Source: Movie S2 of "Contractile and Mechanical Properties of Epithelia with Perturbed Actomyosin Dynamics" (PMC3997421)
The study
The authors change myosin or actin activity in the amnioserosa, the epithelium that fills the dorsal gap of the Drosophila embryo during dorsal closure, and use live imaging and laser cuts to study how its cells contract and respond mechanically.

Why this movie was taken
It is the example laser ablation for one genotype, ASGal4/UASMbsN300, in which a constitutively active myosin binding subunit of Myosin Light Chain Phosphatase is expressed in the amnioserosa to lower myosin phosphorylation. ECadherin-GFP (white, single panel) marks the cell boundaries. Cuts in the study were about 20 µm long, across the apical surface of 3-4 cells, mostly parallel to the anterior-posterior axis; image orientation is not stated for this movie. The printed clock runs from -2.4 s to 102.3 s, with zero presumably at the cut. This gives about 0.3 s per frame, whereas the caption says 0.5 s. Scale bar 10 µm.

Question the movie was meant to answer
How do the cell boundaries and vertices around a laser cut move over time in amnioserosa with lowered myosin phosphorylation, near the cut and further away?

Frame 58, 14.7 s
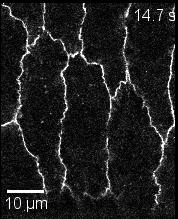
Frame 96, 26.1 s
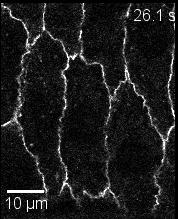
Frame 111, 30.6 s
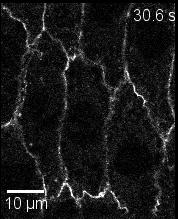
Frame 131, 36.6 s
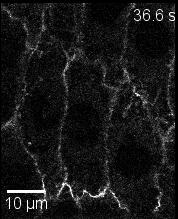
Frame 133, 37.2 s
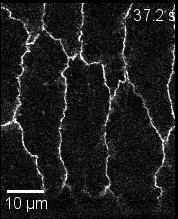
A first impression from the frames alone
Tissue along the cut axis overshoots its pre-cut position after recoiling. Seen: earlier measurements put this vertex about 1.2 µm outward at the plateau near 15 s, back at its start by about 76 s, and about 1.4 µm on the wound side by 102 s. The lower ends stay drawn in from the opposite direction. Inference: delayed elastic recovery can return a vertex towards its start, but a passive sheet that has lost tension at the cut should not carry it past that point. Overshoot from both sides therefore favours an active inward pull (residual medial myosin, a wound response) or relaxation of surrounding cells, despite lowered myosin phosphorylation. Shared drift of about 0.3-0.6 µm and wall slope explain part of it.

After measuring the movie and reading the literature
Cut tissue springs apart, then shrinks past start
In one movie of a laser-cut fly embryo membrane with lowered myosin activity, the cut cell first springs apart and by about 100 seconds is shorter than before the cut, as also happens in the normal embryo's movie, and by no more than uncut cells in another normal embryo change as they pulse.

What could not be tested comes first: there is no uncut MbsN300 movie, no myosin channel here, no z-stack and one cut per genotype. The one baseline available, uncut wild type in S6, spoke against a cut-specific effect: near-vertical pairs of similar length vary with an SD of 1.9 µm over 105 s, and 12% shorten by 2.2 µm or more (one embryo, overlapping windows, automatic tracking).

The observation itself holds. Two side junctions of one cell are cut, leaving small gaps mostly bridged by about 41 s. The upper vertex moves outward about 1.0 µm by 15 s and 1.2 µm later, recrosses its start near 70 s and ends 1.2-1.8 µm on the wound side. Subtracting side-vertex drift leaves 0.4-1.2 µm; the neighbouring upper-right corner and apex keep much less. All 4 of 4 distances across the cut end 2.2-3.4 µm, or 7-12%, below start, though only 2 of 4 had first lengthened by more than 1 µm and all share one cell. Refocusing at 62 s may add up to about 0.9 µm to one pair, but frames of similar depth keep the shortening.

It is not clearly confined to the cut. In the same movie two uncut pairs lengthen, but a third shortens 1.0 µm, and a span that does not cross the cut shortens 10%.

Nor is it special to lowered myosin phosphorylation. Overshoot occurs in 3 of 4 ablation movies: wild type (3 of 3 cut pairs, 22-30%), MbsN300 (4 of 4) and ctMLCK (4 of 4, 10-35%). In DiaCA 0 of 3 pairs return; they keep widening, to +1.5 to +2.0 µm. In wild type 3 of 3 uncut pairs shorten too, by less; in ctMLCK uncut pairs hardly shorten.

The first reader's argument is partly right: passive recoil from a resting sheet would not end shorter. But amnioserosa cells pulse with periods of 90-360 s, so the sheet is not at rest. An ordinary pulse is sufficient for MbsN300; a wound response is also admissible, best suggested by ctMLCK. Myosin's role and the trigger are inferred.

The authors limit ablation readings to about 0.1-10 s because cells then remodel in wound healing, and note that MbsN300 cells may retain enough myosin activity to contract. The figures I opened show 15-20 s or fit parameters, not the later reversal; Figs S4 and 7 were not opened. Searches of open abstracts found no closer report.

The finding is real, largely expected, and worth little beyond a lead: whether reversal truly fails in DiaCA needs many cuts and uncut controls.

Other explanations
(a) Spontaneous pulse or in-plane fluctuation (about 42%, within active contraction). For: amplitude inside the uncut wild-type range; pulse period 90-360 s; spans not crossing the cut shorten too (V-R 10%). Against: 3 of 4 movies show the same order of recoil then shortening; in ctMLCK the 4 cut pairs shorten 10-35% while 3 of 4 uncut pairs change by 2-3% and one lengthens.
(b) Wound-induced contraction (about 28%). For: the ctMLCK contrast; wild-type cut pairs shorten 22-30% against 7-13% for 3 of 3 uncut pairs; the authors' wound-healing statement. Against: wild-type uncut pairs and width (fl-fR -6.9 µm) also shorten; MbsN300 is not clearly cut-confined; DiaCA shows none.
(c) Relaxation or pushing by surrounding tissue (about 12%). For: TL-L and TL-UL lengthen. A pulling cell would give the same, so it does not discriminate.
(d) Focus or changing tilt (about 12%). Refocus accounts for at most about 0.9 µm of V-BR; local tilt cannot be excluded in one plane. Drift alone is excluded for pair distances but weakens single-vertex overshoot.
(e) Passive return (about 6%). Explains a return toward start, not shortening below it, unless the cell was not at rest before the cut.

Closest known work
PMC3997421 (source, opened): nearest; same movies, names wound-healing remodelling as the reason to ignore late times. Left as new: only the size and timing of the late reversal in these four example movies.
PMC4656187 (passages read): amnioserosa area pulses of 90-360 s with medial actomyosin; viscoelastic-fluid material; cites low elastic strain in isolated cells. Same tissue and time scale; no post-cut overshoot in the passages read, no MbsN300 hit.
PMC3174941 (passages read): recoil after hole drilling in DRhoGEF2 mutants, power law over first 5 s; no late phase in the passages read.
PMC9148979 (passages read): initial recoil after epidermal cuts; no late phase there.
PMC8476025 (search abstract only, not opened): damage around laser wounds.
From memory, untested: contraction of laser-isolated amnioserosa cells and wound-triggered apical constriction in fly epithelia.

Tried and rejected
MbsN300-specific behaviour: rejected, wild type and ctMLCK overshoot too. Pure drift: rejected for pair distances, but it removes about a third to two thirds of V's excess and nearly all of the upper-right corner's and apex's with the fixed template. Pure focus shift: unlikely, not excluded for local tilt. Strictly cut-confined shortening in MbsN300: rejected, V-R and AP-R also shorten. Repeated frames: none. S5 was too blurred for vertex tracking. Fixed-template tracking skipped frames 97-131 and 200-217 for defocus.

